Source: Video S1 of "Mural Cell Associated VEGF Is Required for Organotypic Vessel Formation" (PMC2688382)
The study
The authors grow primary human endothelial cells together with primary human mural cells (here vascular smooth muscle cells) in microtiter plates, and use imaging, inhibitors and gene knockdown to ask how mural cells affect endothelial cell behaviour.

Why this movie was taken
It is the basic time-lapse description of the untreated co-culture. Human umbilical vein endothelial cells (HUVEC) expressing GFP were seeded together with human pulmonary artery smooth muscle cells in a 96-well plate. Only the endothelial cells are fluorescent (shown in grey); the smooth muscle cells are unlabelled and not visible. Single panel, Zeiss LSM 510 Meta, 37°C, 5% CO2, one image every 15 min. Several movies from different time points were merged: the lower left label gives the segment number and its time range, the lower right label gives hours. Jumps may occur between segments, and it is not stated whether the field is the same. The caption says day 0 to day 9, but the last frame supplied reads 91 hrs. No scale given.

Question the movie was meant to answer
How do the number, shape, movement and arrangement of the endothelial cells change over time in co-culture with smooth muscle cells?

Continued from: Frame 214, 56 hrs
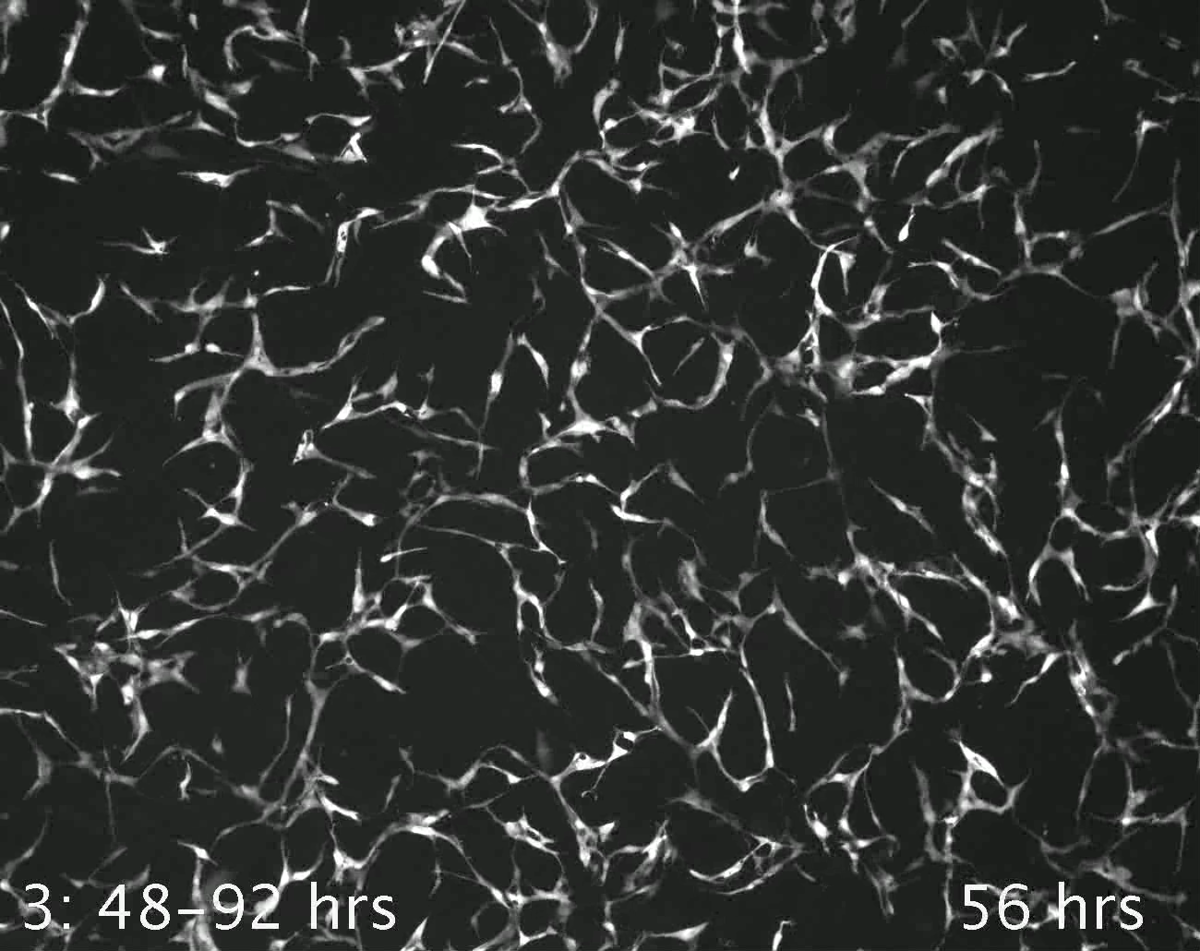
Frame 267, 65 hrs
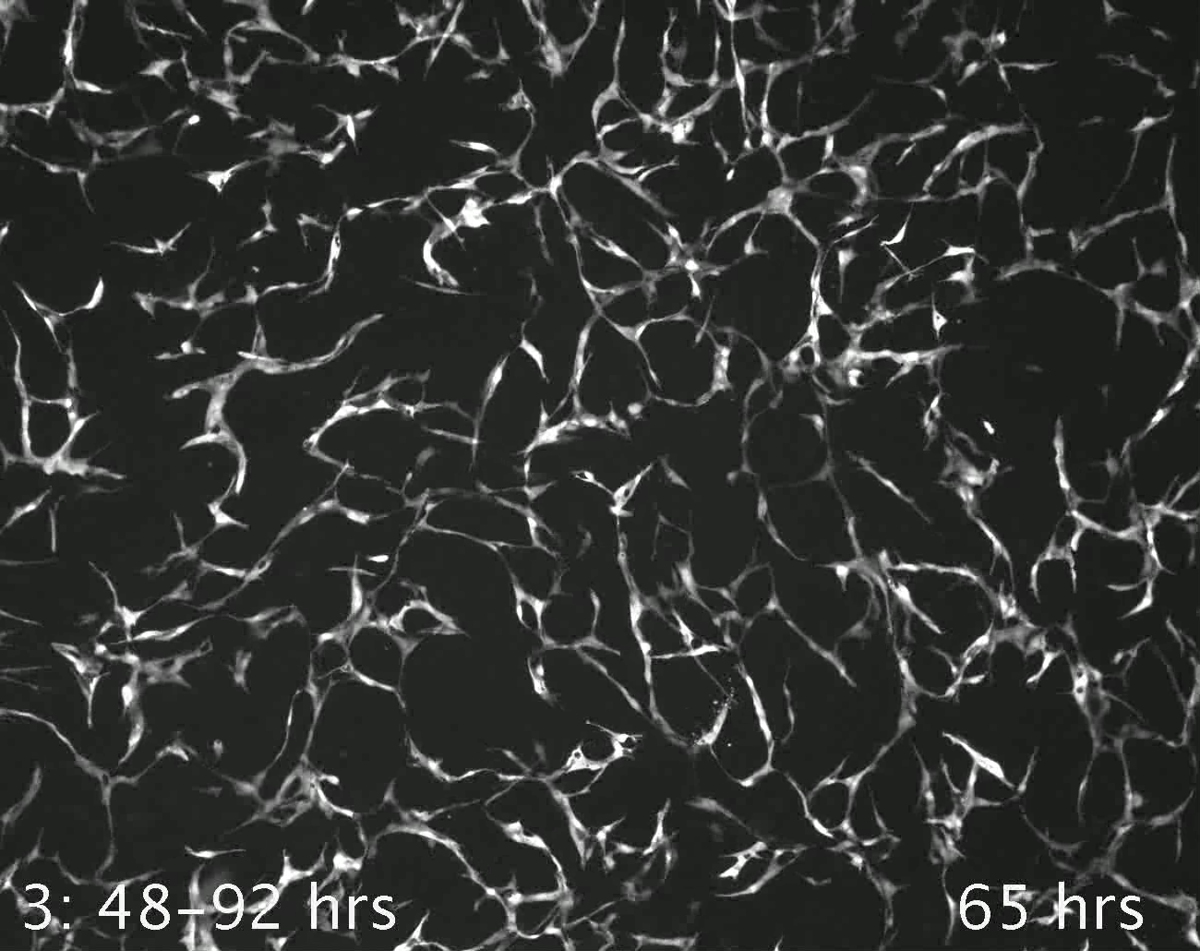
The endothelial cells are turning blind-ended branches into closed meshes, while the main nodes stay put. Below the crowded right-hand node, a slender arm lengthens slowly and meets a thin side process by about 64 hours, enclosing a rounded, cell-free gap. To its left, cells stretch up from a lower group and contact a bright central cell by about 61 hours; that contact is now a long strand. Separate pieces above and left of centre also join into one cord, and at the left edge two cords become bridged at the top, enclosing a compact ring. Protrusion seems to find partners, then junctions and tension probably straighten and hold the link, so stationary nodes would act as anchors.

Death prunes as well: beside the central cords, one bright body breaks into specks at 61–62 hours and fades by 64, and a second scatters near 62 hours, yet neighbouring strands survive. Apoptosis is likely but unmarked. Single cells persist, no clear rise in number is visible, and the enclosed gaps are spaces between cords, not lumens.

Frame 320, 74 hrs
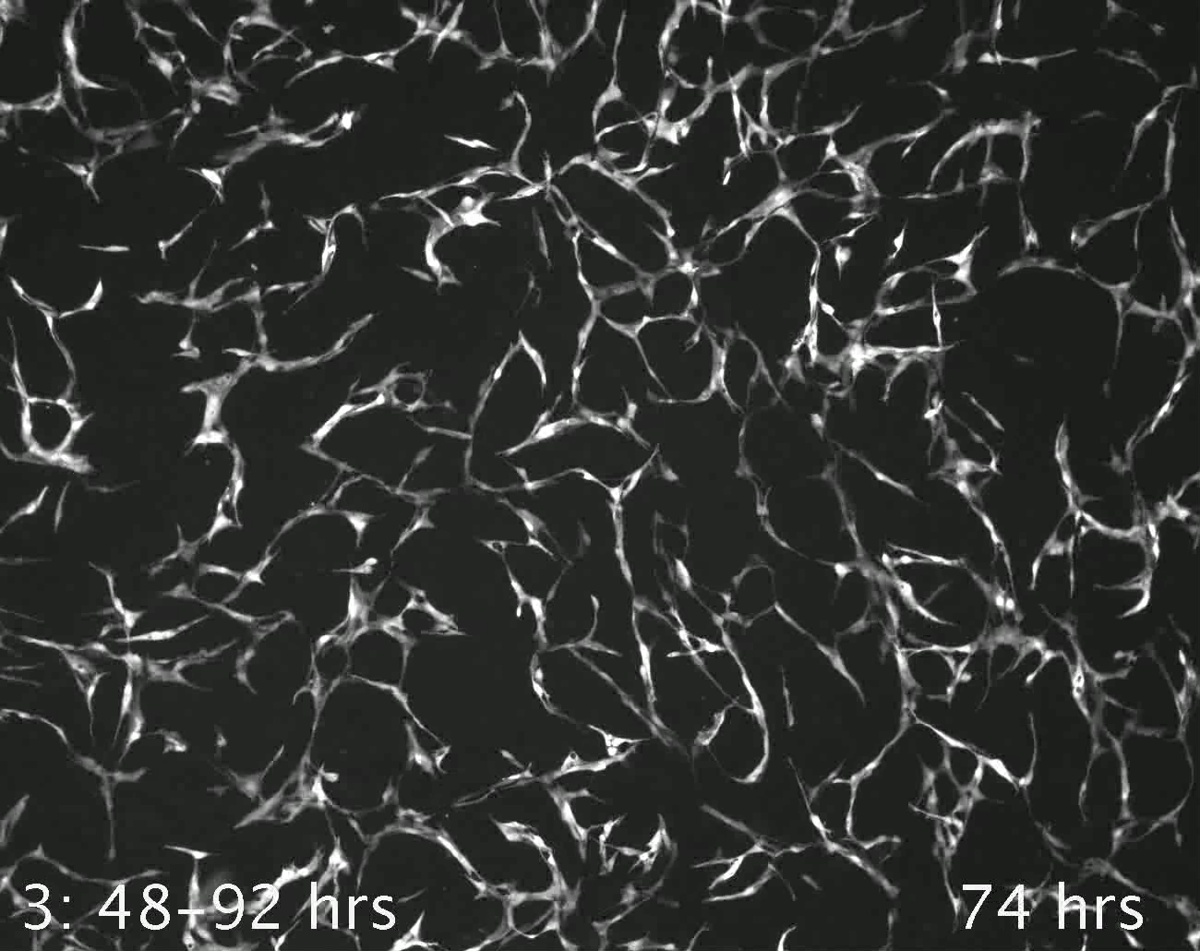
The endothelial cells still gain more links than they lose, even as individual meshes reopen, and the main nodes stay in place. Separate pieces of the network become about a fifth fewer over these nine hours, so cords are being tied into fewer, larger assemblies. Near the centre, an upper arm of cells and the right tip of the Y-shaped cell below grow toward each other and touch by about 71 hours. As the Y-shaped cell's other side has also joined a strand to its left, an almond-shaped gap becomes almost fully bordered. At the lower right, a bright single cell is drawn into a branch from the neighbouring node.

Other links fail. The mesh that closed below the crowded right-hand node has lost its thin cross-link by about 70 hours, but its left strand has lengthened to reach the next node by 74, leaving a larger gap. Below the central cords, a thin strand joining two of them parts near 73 hours. The cord I described as joined above and left of centre has come apart again. Within the right-hand node, a small loop collapses into a denser cluster, as contractile tension would produce. Long-lived links are probably those with stronger junctions or matrix support. Cell number shows no clear rise.

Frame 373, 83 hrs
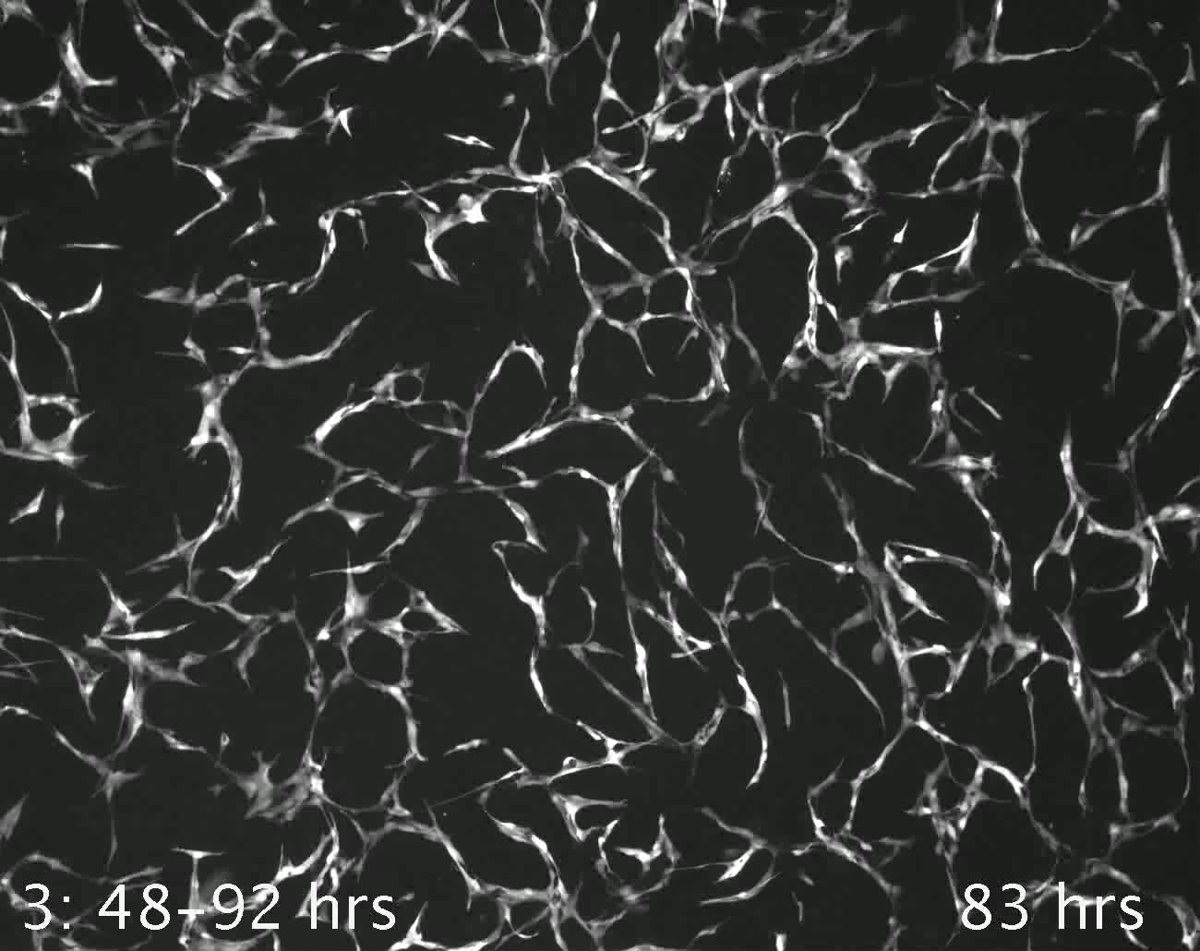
The endothelial cells now keep most of their cords and nodes in place and remodel mainly at free ends and weak links, so the network looks more settled than in earlier intervals: links gained and lost are now about balanced. Below the central node, a cell elongates downward and meets the strand beneath by about 80 hours, bordering a mesh. Above and right of that node, a small loop closes by about 79 hours. Toward the lower right, a blind branch reaches the node above it by about 78 hours and then stays attached, enclosing a wide gap. The cord above and left of centre is also continuous again. Protrusion probably finds these partners, and junctions hold them.

Pruning persists: the strand between the central mesh and the right-hand node loses its upper connection. At the lower right, the end of the bright cell that had joined the node there sheds a cloud of specks at 79–81 hours, suggesting partial breakdown or death of a neighbour, yet the strand keeps its attachment to the node. Cell number shows no clear rise. Unseen smooth muscle contact or matrix may be steadying the surviving cords, but this movie cannot test that.

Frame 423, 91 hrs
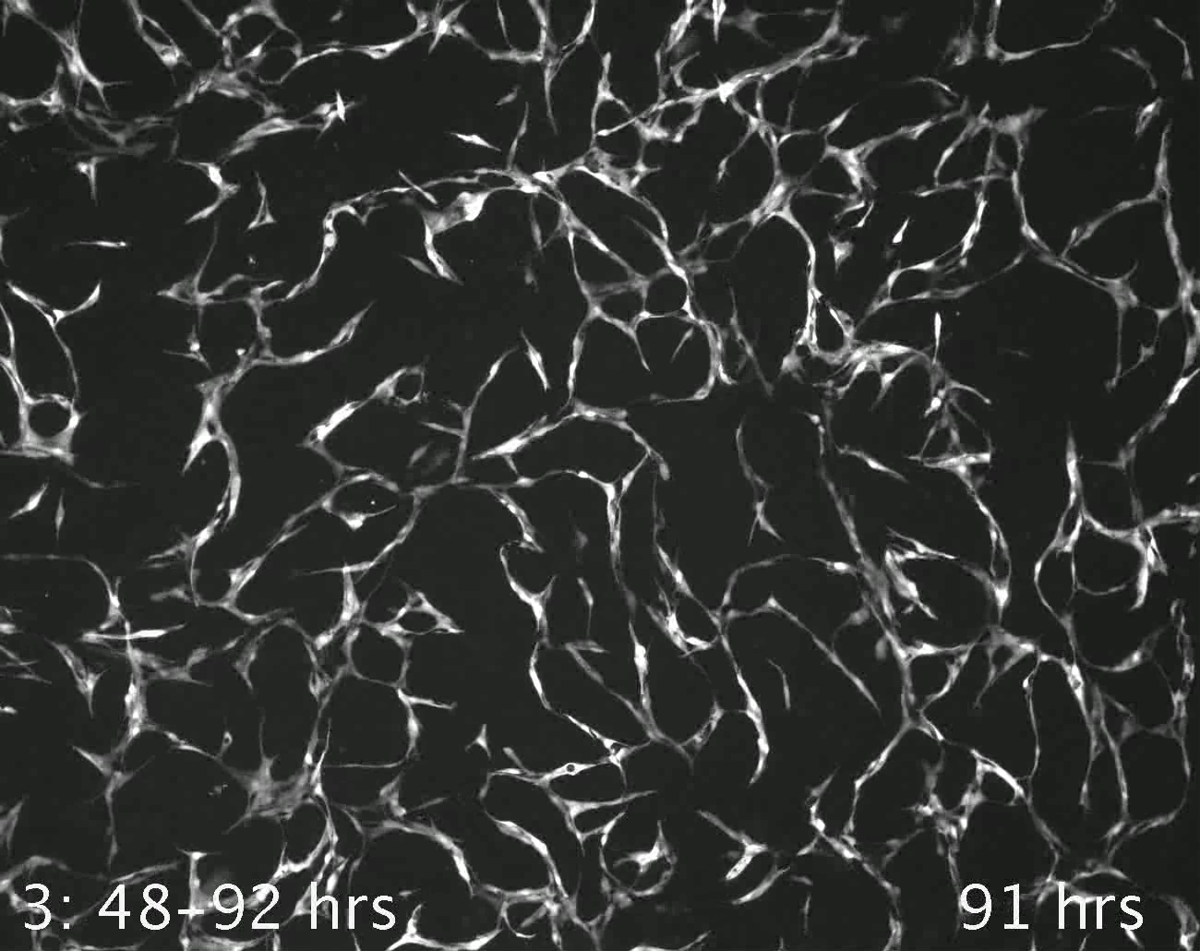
The endothelial cells keep their network largely in place while exchanging a few links, supporting the earlier impression that it is settling. Left of centre, two blind ends meet to form a long cord, tying the left-hand cord to the central mesh by about 87 hours. Another arm bridges to a cord at the upper right. Below the right-hand node, one strand loses its lower connection as a neighbouring arch becomes continuous; above the central mesh, an inverted-U chain separates. Protrusion, junctional adhesion and tension could produce both outcomes.

Several small gaps become rounder, notably in the left-edge node and above the centre, as tension shared around a closed ring would produce. They could resemble lumens, but nothing here shows enclosed tubes. Scattered specks suggest that some death continues.

Over the visible 91 hours, dispersed cells have become elongated, joined and progressively less mobile, mostly by rearrangement, with no clear growth in number. The network is still incomplete, and without an endothelial-only comparison, the smooth muscle contribution stays inferred.

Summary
HUVEC sharing a well with unlabelled smooth muscle cells assembled from scattered individuals into a branching network. At 0 hours they were mostly single, many still round and attaching. Most flattened within about two hours, and by 13 hours they were elongated, individually moving cells. Between 16 and 22 hours some contacts became lasting and short cords appeared, while typical cell displacement fell by over a third from its early value. A second recording, with no matchable cells, showed cords merging and a wanderer joining by about 36 hours. A third, from 48 hours, showed a patchy network whose main nodes stayed put while links formed, broke and re-formed. Links gained outnumbered those lost until about 74 hours: separate pieces roughly halved, and the largest piece grew several-fold. After that gains and losses balanced. Protrusion, junctional adhesion and contractile tension probably drive this, with smooth muscle cells or their matrix perhaps guiding and steadying it; in a similar co-culture, supporting cells lie beneath and between the cords (PMC3951467). Fragmenting cells suggest that death prunes the population throughout.

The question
This movie answers most of the question. Shape, movement and arrangement are clear: compact single cells (0 hours) become spindles (13), short cords (20–22), a patchy network (48) and a more joined one with about twice as many closed meshes (91), while movement shifts from free migration to remodelling at ends and weak links. Number does not rise within any recording: cell bodies stay about level in the first, and fall by roughly a seventh in the second and a twentieth in the third, partly perhaps because merged or dim cells are harder to separate. Field and apparent magnification change between recordings, so counts cannot be compared across 0, 20 and 48 hours, and no clear division was seen. This movie stops at 91 hours, but a companion recording at 216–240 hours shows long, smooth cords that mostly hold still, with one strand breaking into beads. Another companion, treated with the VEGF receptor inhibitor PTK787/ZK and filmed at 24–41 hours, shows sparse, short, isolated cells and no cords, so cord formation probably needs VEGF receptor signalling. Without endothelial cells alone, the smooth muscle contribution cannot be isolated.

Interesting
1. Nodes outlast their links. From 48 to 91 hours several nodes hold position while strands exchange, so nodes may anchor the network through matrix or mural contact. The persistence is clear; the cause is a guess. Label smooth muscle cells and fibronectin, then cut strands or nodes by laser.

2. Cords usually survive nearby death. Cells fragment within or beside cords at about 30, 37 and 61–62 hours, yet neighbouring strands remain. Cord contact may protect cells, or poorly attached cells may die preferentially. Fragmentation is clear, apoptosis likely, protection speculative, and the late companion shows that a strand itself can break up. Track cells with a live caspase-3/7 reporter and compare death inside and outside cords.

3. A ring of cords tightens. The left-edge gap, closed only by 65 hours, loses about 40% of its area by 91 and ends slightly rounder, after being less regular at 74–81. Shared tension around a closed ring would do this; an early lumen is possible but unsupported. The shrinkage is clear, the rounding modest. Ring ablation or a ROCK inhibitor would test tension; confocal sections with podocalyxin staining would test for lumens.

